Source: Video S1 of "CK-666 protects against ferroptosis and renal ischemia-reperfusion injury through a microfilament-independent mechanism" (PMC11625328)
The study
The authors work on ferroptosis, an iron-dependent form of regulated cell death driven by lipid peroxidation. They ask what part actin microfilaments play in it, using cultured cells and compounds that act on actin.

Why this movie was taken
It is the opening description of actin in cells given a ferroptosis inducer. Human HT1080 cells carry a lentiviral actin chromobody fused to TdTomato, a probe that binds actin and lets it be followed in living cells; it is shown here in greyscale, brighter where there is more probe. The cells were given 2 µM RSL3, which inactivates the enzyme GPX4; times are after its addition. Single panel, one channel, imaged live on a Zeiss LSM 880 microscope. The printed clock runs from 0 to 321 min; the frame interval is not stated, but is about 3 min if the distinct frames are evenly spaced. Some frames are repeats. Scale bar 20 µm. No untreated control is shown.

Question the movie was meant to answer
Do the actin signal and the shape of the cells change over time after RSL3 is added, and if so, how and when?

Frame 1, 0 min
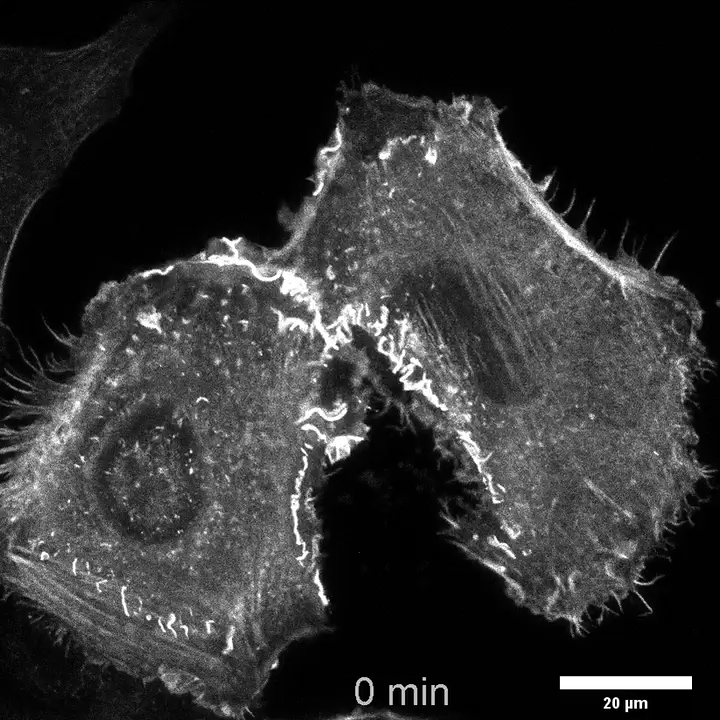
These are HT1080 fibrosarcoma cells, whose spread shape depends on a balance between actin polymerisation pushing the membrane outward, myosin-driven tension in bundles and cortex, and adhesions anchoring both. The chromobody reports where actin filaments are dense, over a diffuse haze that probably includes unbound probe. GPX4 normally uses glutathione to reduce phospholipid hydroperoxides to harmless alcohols. RSL3 inactivates it, so iron-driven lipid peroxidation can spread until the plasma membrane fails. The experiment asks whether the actin network and cell shape change along the way.

At 0 min the cells look intact and mechanically engaged. Two well-spread cells touch at a narrow junction, with a dimmer neighbour, probably expressing less probe, beside them. Parallel stress fibres cross the right-hand cell near its nucleus and line the lower margin of the left-hand one, and a thick bundle along a concave edge suggests tension between anchored corners. Fine spikes at the free margins are filopodia or retraction fibres, which a single frame cannot separate. The brightest actin forms curled ridges near the contact and facing margins, probably membrane folds or ruffles, while short specks across the cell bodies could be microvilli or endocytic actin. Neither cell is rounded or ballooned, so this is the within-movie baseline.

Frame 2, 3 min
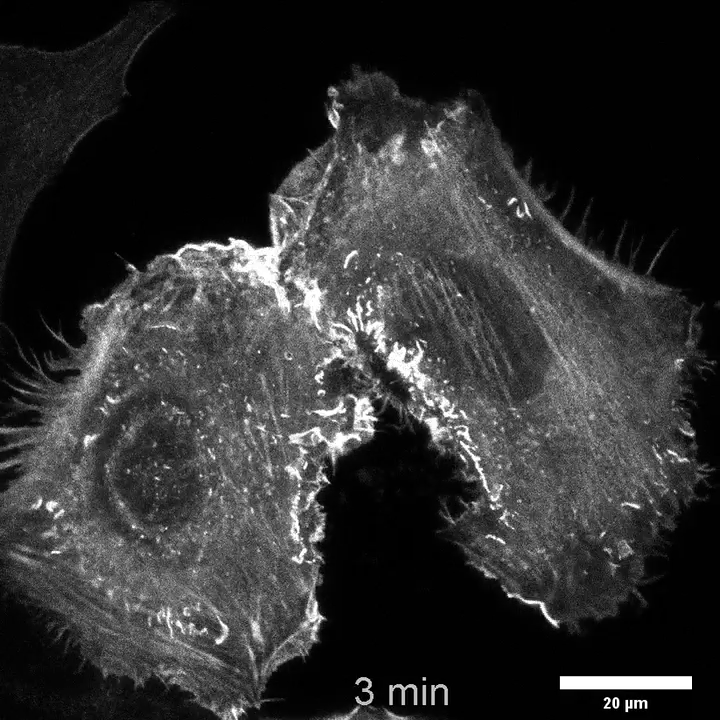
Both cells are remodelling their edges while keeping their overall spread shape, the ordinary turnover expected of live, motile fibrosarcoma cells. In the notch above the contact, the right-hand cell has pushed out a thin, actin-ribbed web, and its apex has also advanced slightly. This is probably branched, Arp2/3-driven polymerisation, with the ribs being bundled filaments. The curled ridges at the contact and along the left-hand cell's upper margin have changed shape and position, so they behave like dynamic ruffles rather than fixed bundles.

The stress fibres and many marginal spikes persist, so the contractile, adherent framework is holding. That persistence slightly favours anchored retraction fibres over probing filopodia. Fibres over the right-hand nucleus look clearer and the concave edge bundle dimmer, but a small focus shift could do both.

Three minutes is probably too soon for GPX4 loss to have let much lipid peroxide build up, and without an untreated control this ruffling cannot be attributed to RSL3.

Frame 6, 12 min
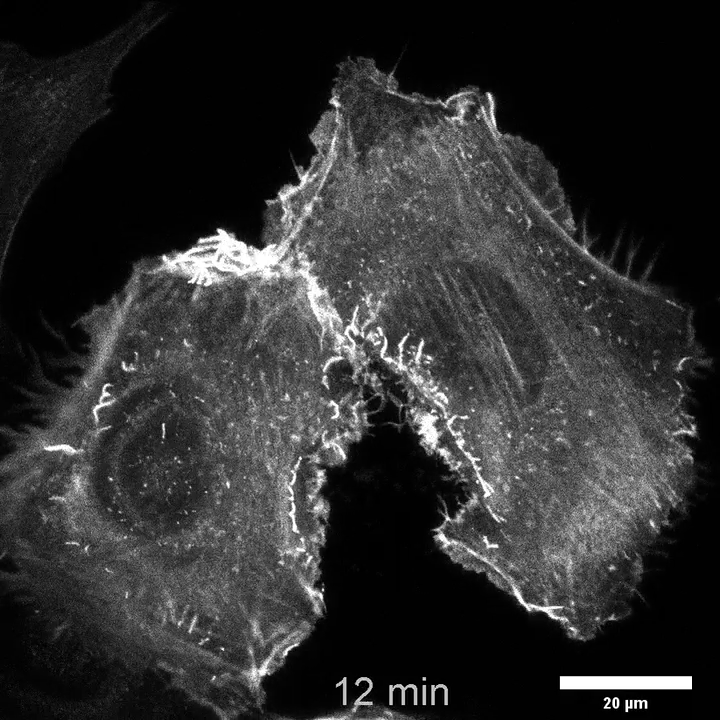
Both cells keep remodelling their margins, with actin-driven protrusion and folding but no loss of adhesion or general shape. The right-hand cell has spread a thin, broad lamella beyond the tense bundle on its outer concave edge, over ground where spikes stood earlier. Branched polymerisation is probably pushing membrane past a contractile arc that still holds. In the notch, its web folded back into a bright ruffle and then re-extended, so protrusion there is cycling rather than advancing steadily.

The left-hand cell's upper margin has gathered into a dense tangle of finger-like actin folds, and actin now lines the contact more continuously. Thin strands span the gap just below it, possibly filopodia or membrane tethers.

Stress fibres persist over the right-hand nucleus. The left-hand cell's lower stress fibres and side spikes have faded together, which fits a focus shift better than disassembly. Nothing here yet points specifically to ferroptotic damage.

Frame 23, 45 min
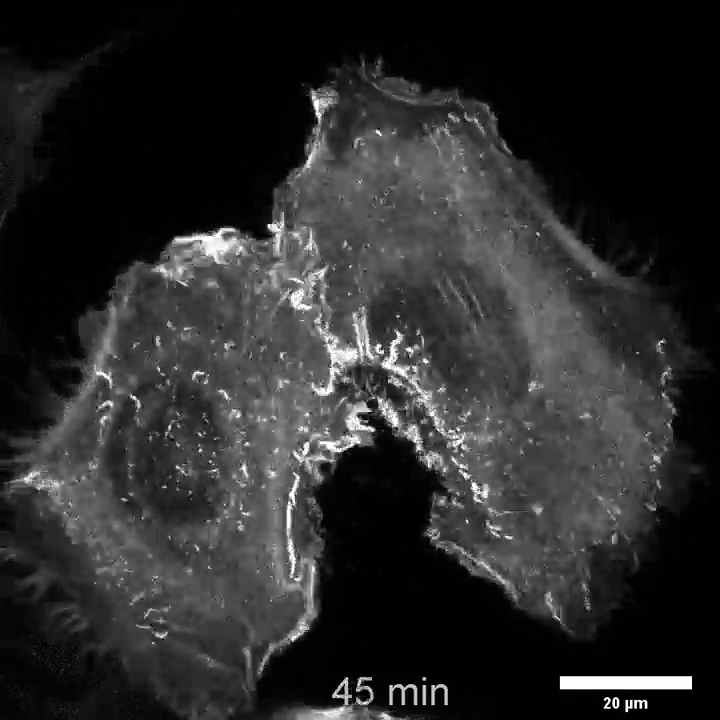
Both cells stay spread and attached through 45 min, still cycling between protrusion and withdrawal. The right-hand cell's thin lamella first spreads along its whole outer flank, reaching its greatest extent at about 24-27 min, then largely withdraws by 42-45 min and exposes faint spikes that are probably retraction fibres. Meanwhile the left-hand cell's upper ruffle has kept reshaping and is now less dense, and actin along the contact, still nearly continuous at 39 min, has broken into separate curls, though the cells still touch. The long ridge beside the gap persists, so some folds are more stable than others.

Short actin structures over the left-hand cell look sparse from about 15 to 36 min and then return, no more numerous at 45 min than at the start, although several are now curled. Compression blurs fine actin in the sparse stretch, so real loss and regrowth cannot be claimed. They are probably microvilli or small dorsal folds, and endocytic actin is less likely at this size.

The right-hand cell's stress fibres are shorter and dimmer, which could mean less basal tension, but a slightly higher focal plane would also dim them. There is no rounding or ballooning, so any ferroptotic effect remains unproven.

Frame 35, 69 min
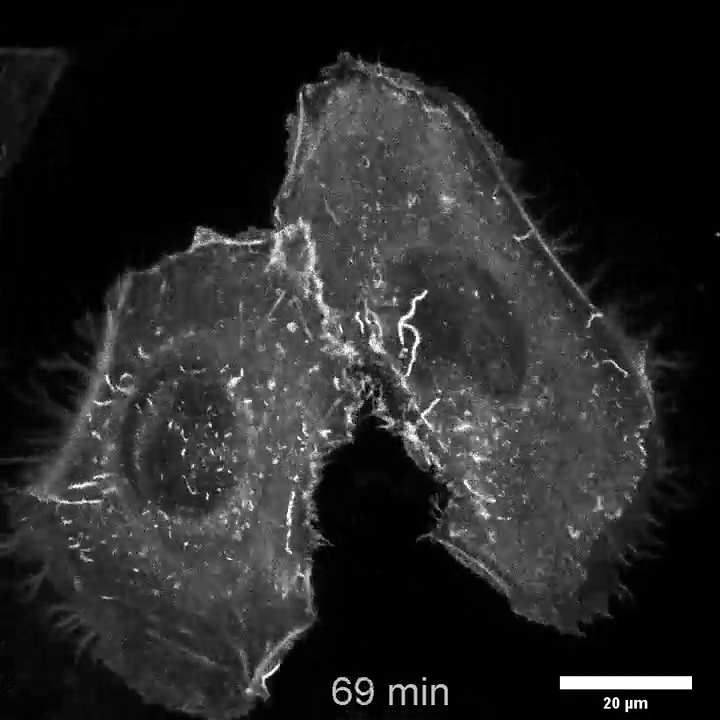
Both cells shift from marginal ruffling toward edge withdrawal, while staying attached and spread. The left-hand cell's upper ruffle collapses into a thin actin rim by about 57 min and, despite brief thickenings, does not rebuild, suggesting less branched polymerisation there. Over the same minutes the larger dorsal curls around its nucleus become about half again as numerous, so actin is being built into small upper-surface folds or microvilli as the margin quietens. The contact has become a more continuous actin seam again. The right-hand cell draws its outer margin in by a few micrometres, straightening the edge bundle and leaving spikes outside it, which strengthens the case for retraction fibres.

That cell's fibres over the nucleus fade by about 60 min. Because spikes near the substrate are now clear, an upward focus shift explains this less well, so real disassembly becomes more likely. Near the gap, its short actin fingers lengthen and bend until about 60 min, then a single long, branched strand stands out, separate from the edge by 69 min. It is probably a dorsal fold or long filopodium-like projection.

Reduced protrusion with continuing tension would fit, but normal motility could too; neither cell rounds or balloons.

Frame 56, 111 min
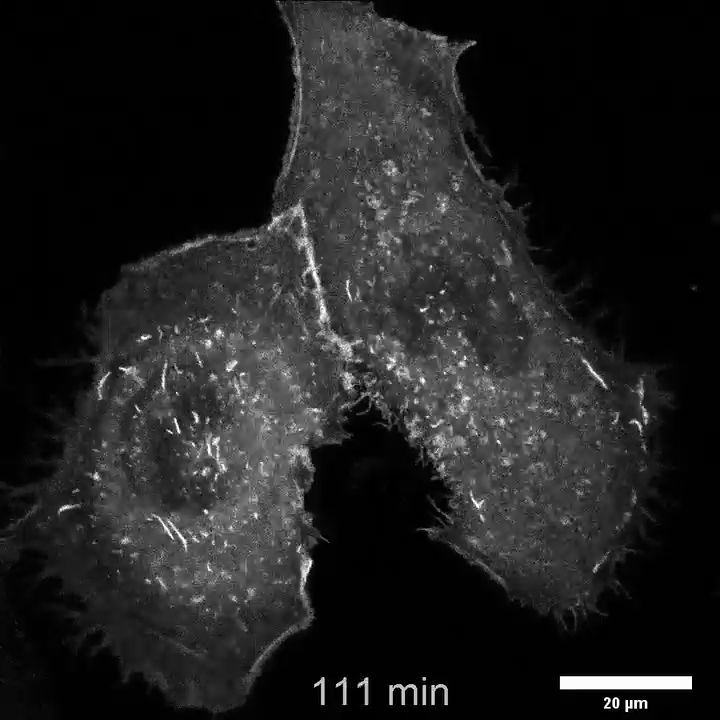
The right-hand cell is elongating while the left-hand cell draws in. The right-hand apex advances about 7.5 µm from about 72 min, roughly 0.2 µm/min, and reaches the edge of the field by 105 min, so protrusion is still available there. From about 96 min, its flanks curve inward below a new pointed corner, as expected if tension pulls membrane in between adhesions. The leading edge carries only thin actin, so it is extending without the earlier bright ruffles.

The left-hand cell pulls back its outer and lower margins, losing about a tenth of its visible area and leaving spikes that are probably retraction fibres. Its dorsal curls stay, but its side bundle fades, which would fit less marginal tension.

Meanwhile, the right-hand cell's long strand looks split in two at 84 min, shrinks to a curl by 96 min and is gone by 99 min. Compact actin patches accumulate beside the gap and around the nucleus, perhaps microvilli, dorsal folds or endocytic actin. The contact narrows into a straighter seam, probably under more tension.

Dimmer nuclear shadows and margins allow some focus rise. Nothing rounds or balloons; motility remains a sufficient explanation.

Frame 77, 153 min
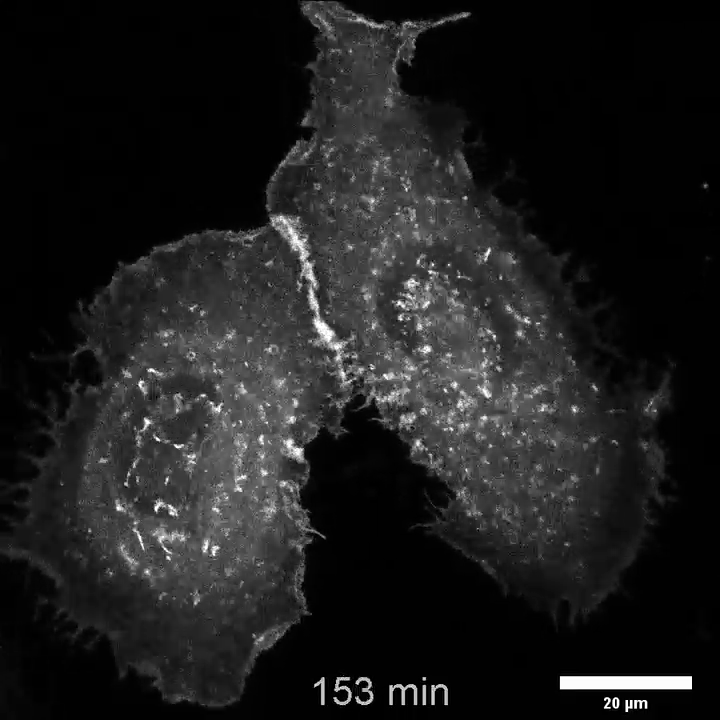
The right-hand cell loses width near its apex, the tip of which now lies outside the field. The neck narrows from about 25 µm to 17 µm by 144 min, at roughly 0.2 µm/min, then about twice as fast to roughly 13 µm, leaving a thin actin-bearing arm at the old corner, probably held by an adhesion as membrane withdraws. The smooth bundles along both flanks fade and the edges become irregular, so contractile arcs are probably disassembling or reorganising. Protrusion continues locally: from about 126-132 min, a rounded, thin lamella fills the notch above the contact, and from about 147 min a second thin sheet spreads from the outer shoulder just below the narrowing neck. Their flatness, and the first one's persistence, favour lamellae over blebs.

Actin curls gather over that cell's nucleus from about 126 min, densely by 144 min, while the left-hand cell's straight rods give way to curls, transient rings and arcs around its nucleus. These are probably dorsal folds or microvilli, though higher focus could expose them. The contact seam thickens late, so the cells remain coupled.

Neither cell rounds or balloons, and RSL3 cannot yet be singled out as the cause.

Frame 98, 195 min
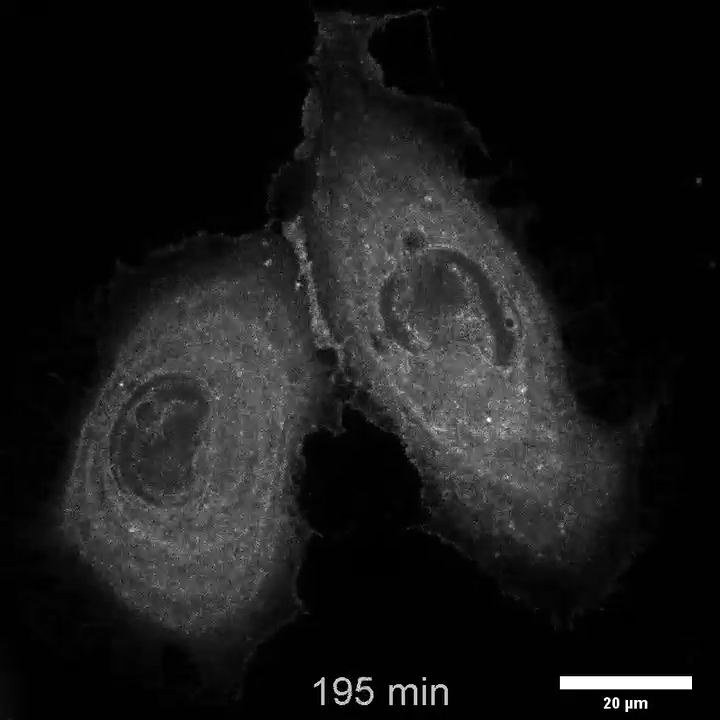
Both cells are leaving the flat, ruffling state, the clearest change so far, and their bodies are probably thickening. The chromobody loses its bright dorsal curls and becomes a diffuse, grainy haze around the nuclei, while the outer lamellae and spikes fade. The left-hand cell changes first, from about 162 to 180 min; the right-hand cell keeps its curls until about 180 min, then loses most by 189 min. This staggered timing argues against a focus shift alone.

Filaments may be disassembling and releasing probe, but if the cells are growing taller, their upper surfaces would also rise out of a plane now cutting through the nuclei. Faint concentric lines suggest that some filaments or membrane folds remain.

The contact seam thins and dims, mainly after 180 min, though the cells stay joined. The right-hand cell's neck narrows further, and small round probe-free spaces near its nucleus are probably vacuoles. Early ferroptotic swelling fits, as does partial rounding; neither cell has ballooned or visibly ruptured.

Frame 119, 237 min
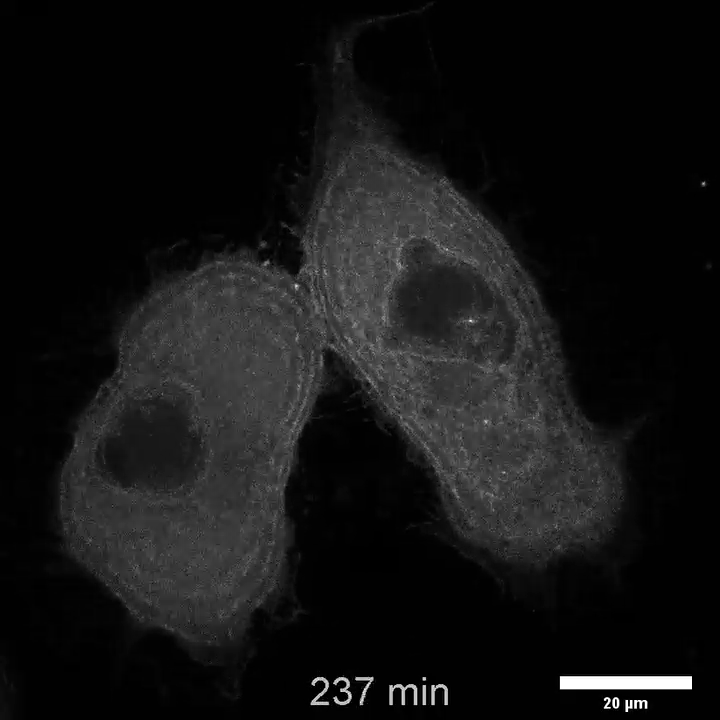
Both cells are drawing in their thin margins and becoming smooth-edged, thicker bodies. The left-hand cell bulges into two lobes by about 222 min, with an indentation beside its nucleus. The right-hand cell's lower lamella retracts mostly before 216 min, its notch lamella shrinks by about 228 min, and its neck narrows to a thin tether. Short spikes left around both cells are probably retraction fibres, so some adhesions still hold.

The concentric actin lines sharpen and gather near the margins, while the interior becomes an even haze. They could be circumferential bundles or folds on steepening sides; contraction or swelling could produce either. The bright contact seam peaks around 222 min, then gives way to two smooth edges pressed together at a shorter contact.

The nuclear shadows clear and the left one rounds, fitting a section deeper through taller cells, though nuclear shape change is possible. Ferroptotic swelling is now more plausible, but the retained probe and lack of ballooning give no sign of rupture.

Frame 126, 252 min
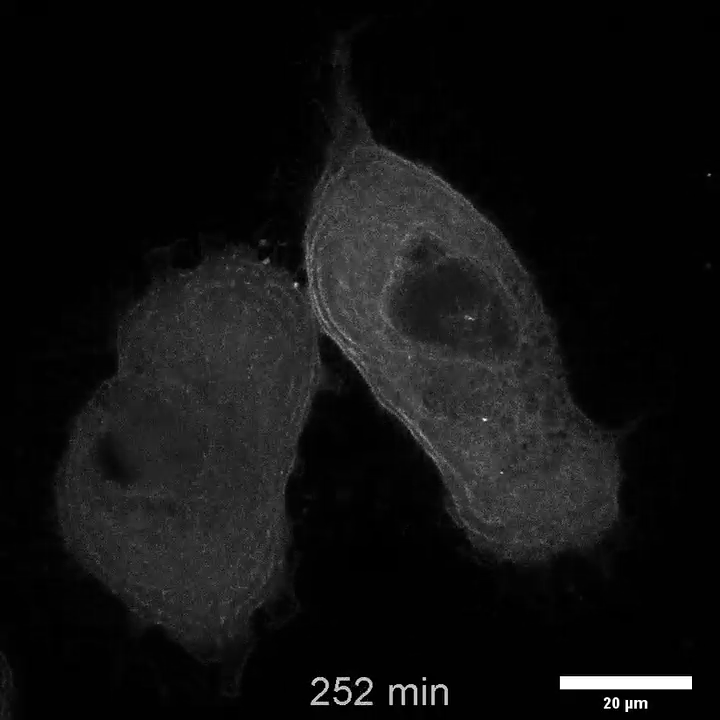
The left-hand cell's nucleus stops excluding the chromobody, the first sign here that an internal barrier is failing. From about 243 min the nuclear signal rises, gaining about half by 252 min, while the surrounding cytoplasm loses about a quarter, so the nuclear shadow nearly vanishes. Tilt or a move out of the optical section could blend the two, but the right-hand nucleus stays dark and sharp, so probe entry through a leaky nuclear envelope is more likely. Nuclear rupture has been reported in HT1080 cells given RSL3 (PMC12727941). A dark crescent at one side stays probe-free, perhaps a sealed vacuole. Between 249 and 252 min this cell dims faster than its neighbour, so bleaching is not enough and slow probe loss may have begun, although its outline is intact and its concentric lines only weaken.

The right-hand cell continues to tighten into a smooth, compact body. Along its contact-facing side, irregular actin lines join into two or three parallel lines by 246 min, while the spikes in the gap disappear; circumferential bundling or folds in a steepening side wall would fit. Its opposite flank gains small probe-free spaces, probably vacuoles or swollen organelles. A short actin rod has stayed in place within its nuclear shadow since about 195 min. It could be nuclear F-actin, also described after RSL3 (PMC12727941), or a fold above or below the nucleus.

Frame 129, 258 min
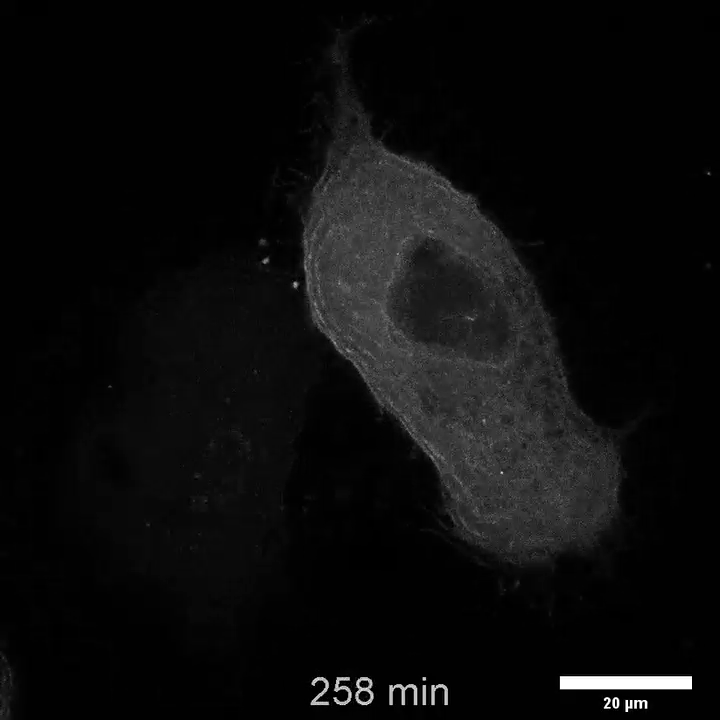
The left-hand cell has probably lost its plasma membrane barrier, the first strong sign of death here. Its chromobody signal falls by about 40% between 252 and 255 min and is roughly four-fifths gone by 258 min, while its neighbour's changes little, so bleaching or a field-wide focus shift cannot explain it. A probe this large (about 70 kDa) needs sizeable breaches to escape, consistent with membrane failure after lipid peroxidation. Nucleus and cytoplasm now empty together, as expected once the nuclear envelope no longer holds probe apart, and only the dark crescent beside the nucleus still stands out. The concentric lines vanish too, but filaments need not have disassembled: bound probe can detach and leak out. The faint outline hardly shrinks, and the remaining specks and small ring are probably probe trapped in vesicles or debris.

The right-hand cell keeps its probe and a dark nucleus, so it remains sealed to the probe. Its nuclear outline becomes more angular and its parallel lines loosen, while spikes reappear at its lower end, allowing a slight focus drop.

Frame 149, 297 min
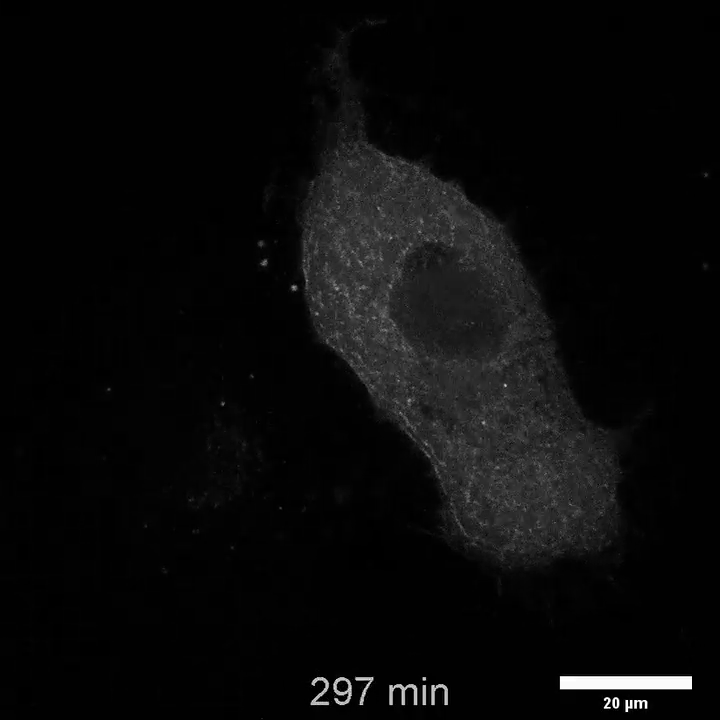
The surviving right-hand cell reorganises its actin without losing its membrane barrier, while the left-hand cell stays empty, so that leak was not transient. The survivor's parallel lines beside the former contact thin by about 270 min and have mostly gone by 276-282 min, leaving a smooth haze and a thin rim. Its outline barely changes, so losing its neighbour does not bring visible recoil or spreading. Bundles may be disassembling, or membrane folds flattening as the cell swells. The rod in its nuclear shadow also fades, by about 267 min.

By 291 min, and strongly by 297 min, the haze gives way to many short actin specks. They fill the cytoplasm but largely spare the nucleus, which favours actin foci or actin-coated vesicles inside the cell over dorsal microvilli, although focus could still contribute. The nucleus becomes rounder but still excludes probe, and dimming is modest, so there is no sign of the neighbour's abrupt leakage.

Another cell at the field edge is brightest at about 267 min and then slips out of view by about 282 min. Its signal shrinks along the edge rather than fading in place, so withdrawal is more likely than leakage.

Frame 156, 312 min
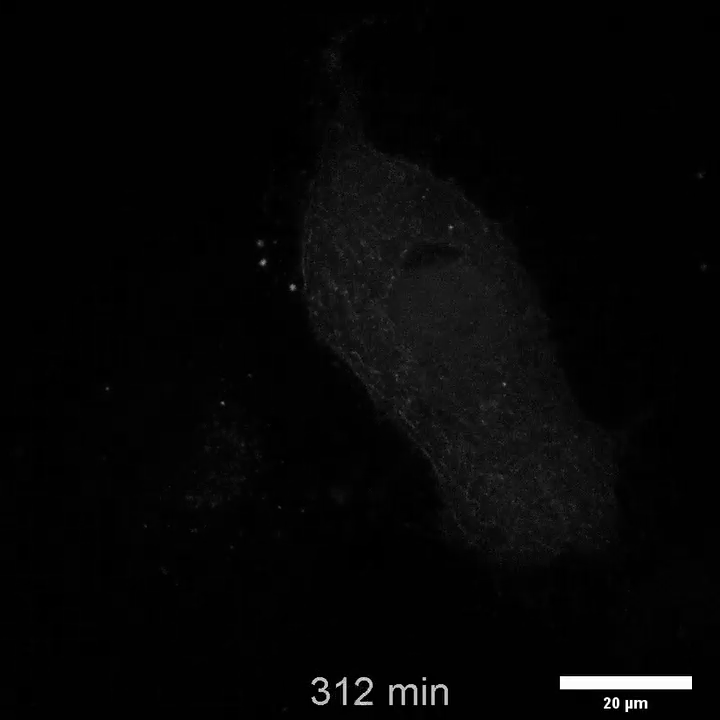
The right-hand cell is now losing its membrane barrier too, roughly 50 min after its neighbour. Its chromobody signal starts to slip between 300 and 303 min, falls clearly by 306 min, and about half remains at 312 min. Trapped debris beside it stays bright, which argues against bleaching or a focus shift. The loss is slower than the left-hand cell's, so its breaches are probably smaller or fewer.

The nuclear barrier fails with it. From 303 to 306 min the nuclear signal holds or rises slightly while the cytoplasm drops by a third, and by 309-312 min the nucleus no longer stands out as a dark shadow, so probe has probably entered it. A dark cap beside the nucleus stays probe-free, where a vacuole has pressed against it since about 195 min, and may be that vacuole still sealed. The left-hand cell kept a similar dark crescent as its nucleus filled, so both cells went through the same step, although there the filling came several minutes before the steep loss.

Faint specks and edge filaments outlast the haze, as expected if unbound probe escapes first and some actin remains. The outline barely changes, so the cell leaks without ballooning or collapsing.

